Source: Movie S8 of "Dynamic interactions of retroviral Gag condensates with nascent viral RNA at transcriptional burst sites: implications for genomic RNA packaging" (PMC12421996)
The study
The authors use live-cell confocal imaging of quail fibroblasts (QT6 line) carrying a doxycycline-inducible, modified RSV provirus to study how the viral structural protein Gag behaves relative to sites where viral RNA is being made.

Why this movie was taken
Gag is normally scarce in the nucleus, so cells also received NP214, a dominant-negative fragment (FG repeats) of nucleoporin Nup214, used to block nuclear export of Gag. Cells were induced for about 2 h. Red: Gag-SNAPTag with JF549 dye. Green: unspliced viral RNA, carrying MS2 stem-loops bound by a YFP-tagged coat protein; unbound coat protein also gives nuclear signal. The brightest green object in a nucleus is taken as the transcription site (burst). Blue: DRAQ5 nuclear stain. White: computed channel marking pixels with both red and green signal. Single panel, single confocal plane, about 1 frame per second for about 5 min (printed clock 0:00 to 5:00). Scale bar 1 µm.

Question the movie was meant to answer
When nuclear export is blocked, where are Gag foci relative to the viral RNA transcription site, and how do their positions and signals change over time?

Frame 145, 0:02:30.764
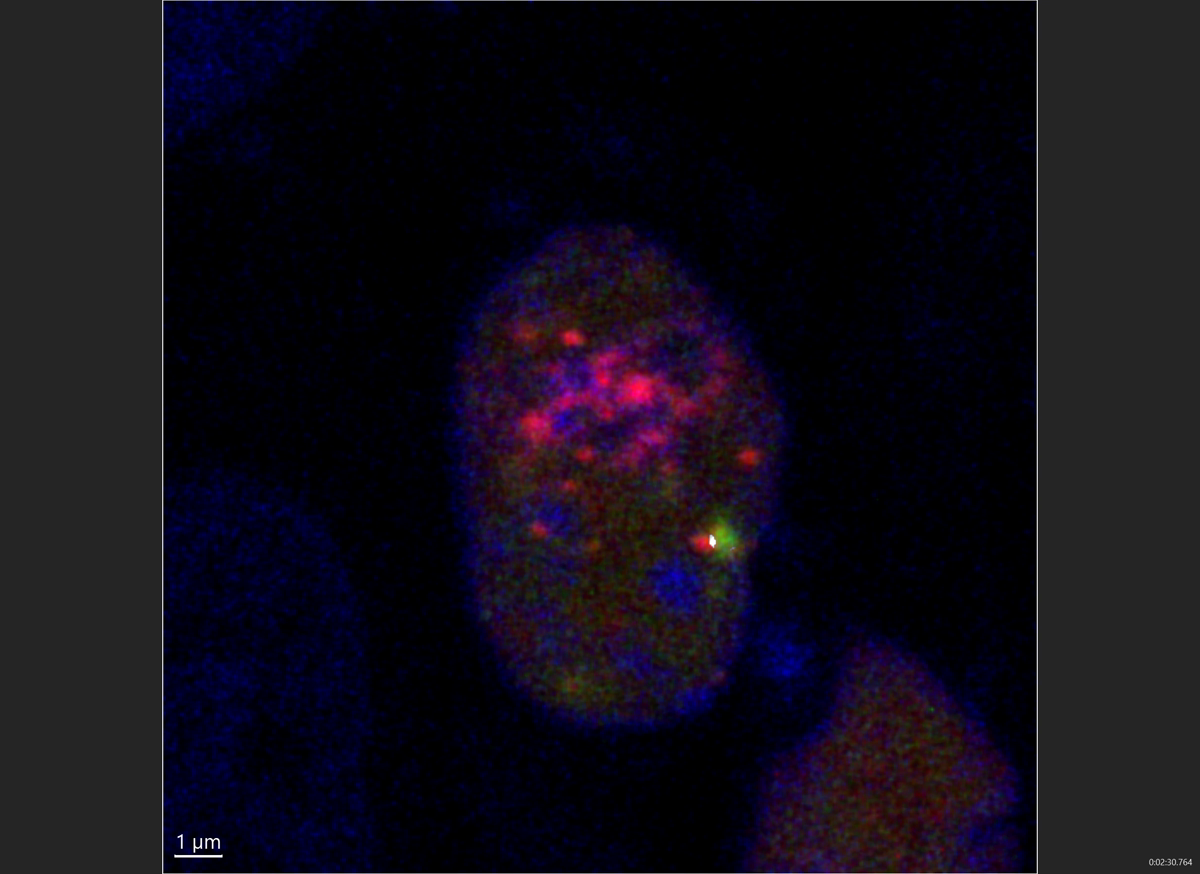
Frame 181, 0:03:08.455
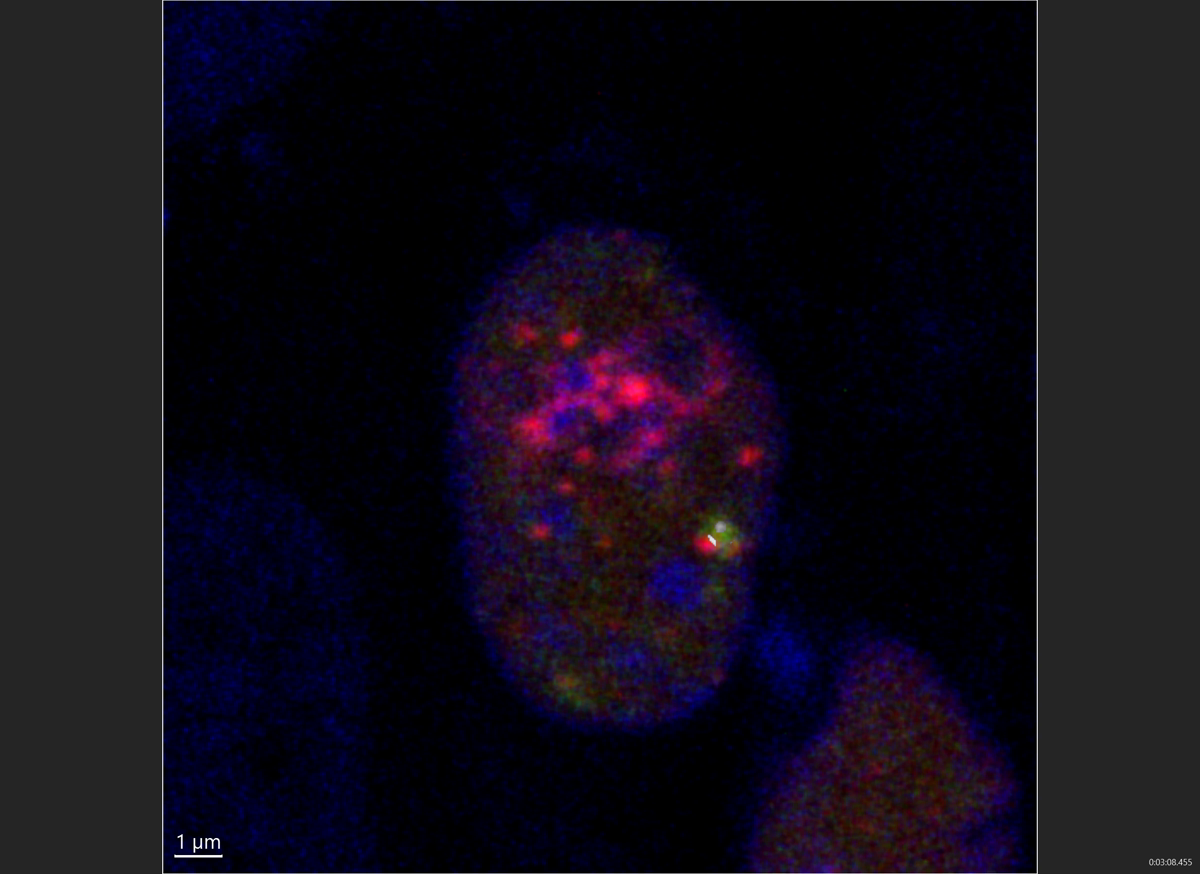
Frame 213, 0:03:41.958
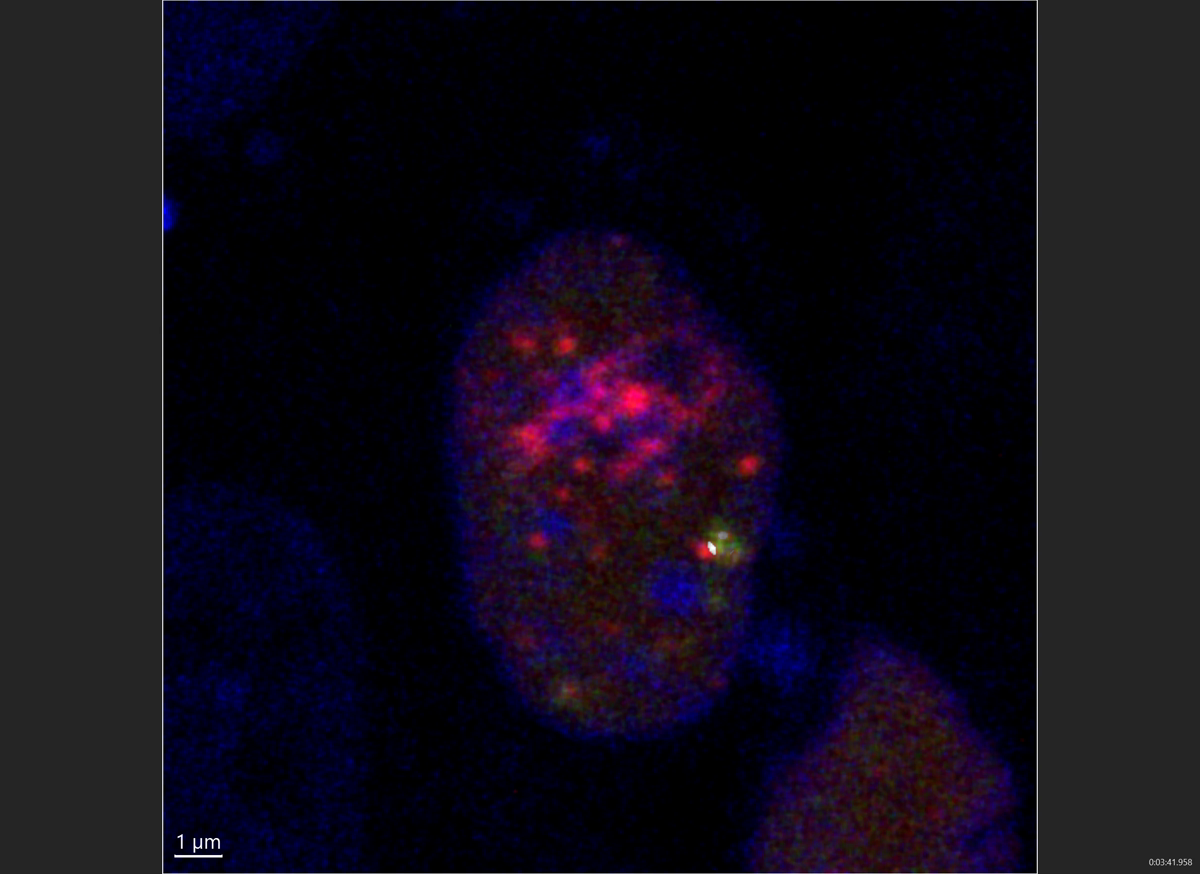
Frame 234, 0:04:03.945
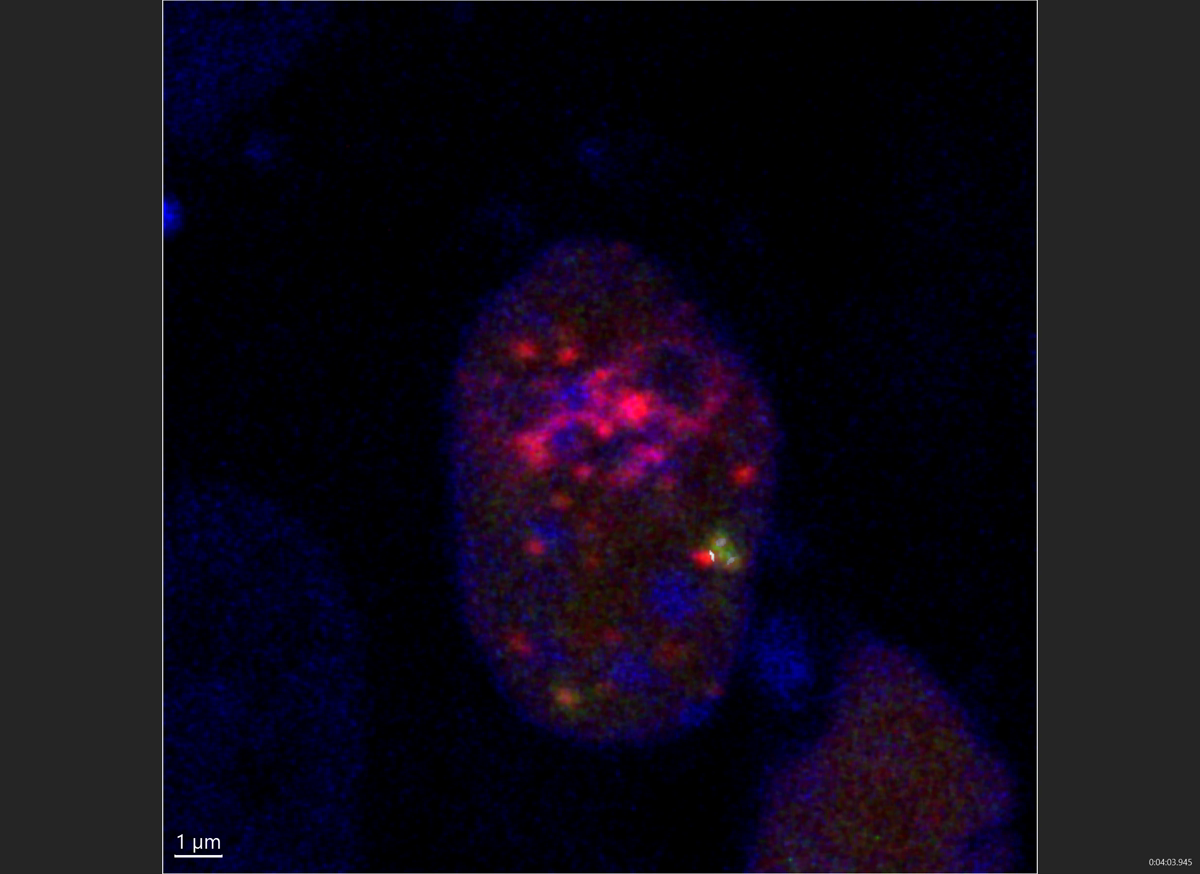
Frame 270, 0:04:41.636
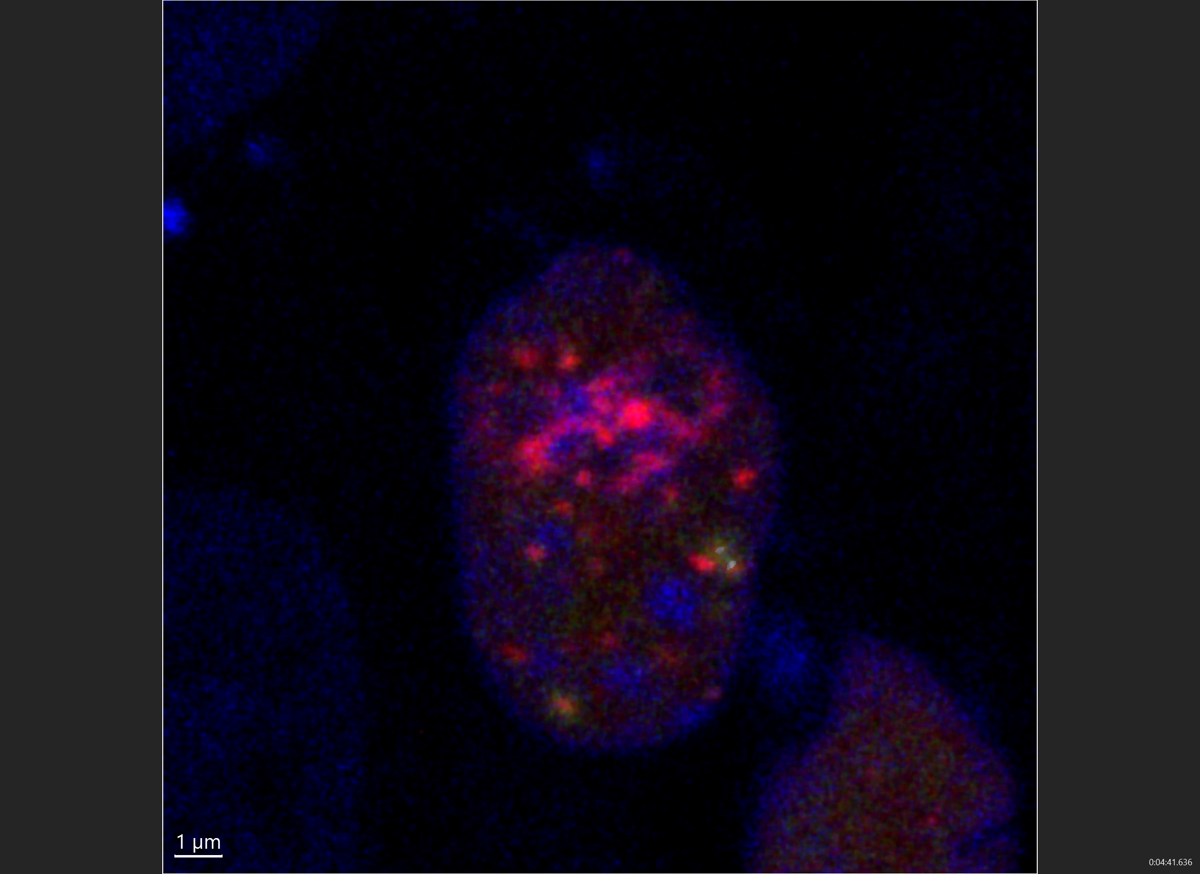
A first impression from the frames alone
A second, weaker Gag population lies within the burst, separate from the docked focus. Frames: as YFP fades, a weak Gag spot stands out in the outer lobe, giving the burst a warmer tint on that side (for example frames 181, 189, 246 and 271). Gag there holds or gains while YFP falls to about a third, which argues against YFP leaking into the Gag channel. Inference: one transcription site may carry two Gag states, a diffuse one on the RNA and a dense one alongside, possibly exchanging molecules. Blur in a single plane remains an alternative.

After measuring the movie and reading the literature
Known third Gag spot at viral RNA site
In the second half of this one movie, the weak red spot on the outer edge of the viral RNA site is more than blur or colour leakage, but the authors already number and plot it as the third of three Gag spots there.

What cannot be tested comes first. There is no YFP-only movie, no z-stack, no raw data and no bleaching experiment, so neither a different Gag state nor exchange between Gag patches can be judged here. Everything below concerns one transcription site in one cell.

The first reader saw a weak Gag spot in the outer part of the burst once the YFP had faded. The main trap is the white co-localization channel, painted over the same place with equal red, green and blue values. I masked those pixels and aligned the frames.

From frame 145 on the spot is real. Its red exceeds the highest leakage ratio seen at a companion YFP spot in 120 of 122 usable frames; the mirror position beside the docked focus does so in 0 of 144. It stays a separate peak after leakage subtraction in 6 of 6 averaged windows. It sits 0.55-0.61 µm from the docked focus, whose fitted tail adds at most 1.3 grey levels there.

Several results go against a stronger reading. In frames 1-72 the spot is red in 43 of 46 usable frames but beats the leakage bound in only 4, so my test does not prove early Gag there, even though the authors mark it at 0 s. The upper lobe, their Gag 2, beats the bound in only 34 of 89 frames and stays a peak in 1 of 12 windows. Masking hides part of both lobes. Red and green at the outer spot also fluctuate together (rho 0.46), which may be leftover overlay or leakage. The later gain is shared by the docked focus and the Gag cluster. The spot is up to 40% wider than the docked focus on one axis but not clearly diffuse. The two foci vary weakly together, with no sign of transfer.

The paper reports the main point. Fig. 6C, from this movie, numbers three Gag condensates and Fig. 6D plots their distances; the text says Gag 3 is not co-localized by centre but overlaps the burst at its edge; the movie legend agrees. Two Gag foci at a burst also appear in Movie S4 and Fig. 3, with intensity traces, while the NP98 movie shows one. Thus 1 of 2 other movies has more than one. The nearest earlier paper I opened reports Gag at large RNA foci and more nuclear Gag foci when export is blocked.

Nothing supported is left as new. Two Gag states at one site remains a guess from position and brightness.

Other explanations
Blur from the docked focus (under 2%): tail at most 1.3 grey levels at L, mirror point at background in 12 of 12 windows. Out-of-plane Gag above or below the burst is not tested.
YFP leakage as the whole signal: frames 145-288 under 4% (120 of 122 frames above the bound); frames 1-72 about 20% (4 of 46). L's first red/green ratio of 0.45 is above the companion spot's same-time 0.26 but within its whole-movie range 0.26-0.53. In Movie S7 the Gag-poor side of the burst gives only 0.13-0.17, a guide only because display gains may differ. For the upper lobe leakage is not excluded in most frames (34 of 89 above the bound).
Painted overlay (about 3%): it writes equal red, green and blue into these lobes, but L survives masking. The red/green correlation at L (rho 0.46) may be residual overlay or leakage and goes against fully independent red.
Two Gag states, diffuse and dense (about 5%): L is near D in width, up to 40% wider on one axis; brightness and place alone do not show a state.
Exchange between D and L (cannot tell): detrended red correlates weakly and positively (rho 0.22); shared focus change or overlay could do this.

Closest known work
PMC12421996 (source; opened, keyword passages and Figs 3, 6, 7): the same three foci in the same movie, numbered and plotted; and, in another cell, two Gag foci with intensity traces inverse to burst RNA. Left over: only per-focus intensity in this cell, which bleaching and display scaling limit.
PMC7157774 (opened, keyword passages): Gag co-localizes with unspliced RNA at large nuclear RNA foci in 73% of cells, and nuclear Gag foci grow larger and more numerous when export is blocked; the passages read do not number several Gag foci on one burst.
PMC7696413 (search abstract only): HIV-1 Gag with unspliced RNA at transcription sites.
PMC11769450 (search abstract only): organization of RSV Gag-gRNA co-condensates in vitro; the likeliest place for Gag/RNA layering, not checked.

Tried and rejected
Raw red values: rejected, the overlay is painted on the lobes. Blur: rejected. Pure leakage: rejected for L in frames 145-288 only. Lobe-specific gain: rejected, other Gag foci rise too. My own earlier statement that three Gag foci are proved in all 12 windows: withdrawn after the leakage test; L passes it in 8 of 12 windows and the upper lobe in 1 of 12. Transfer between foci: no inverse correlation. One registration script ran out of memory.

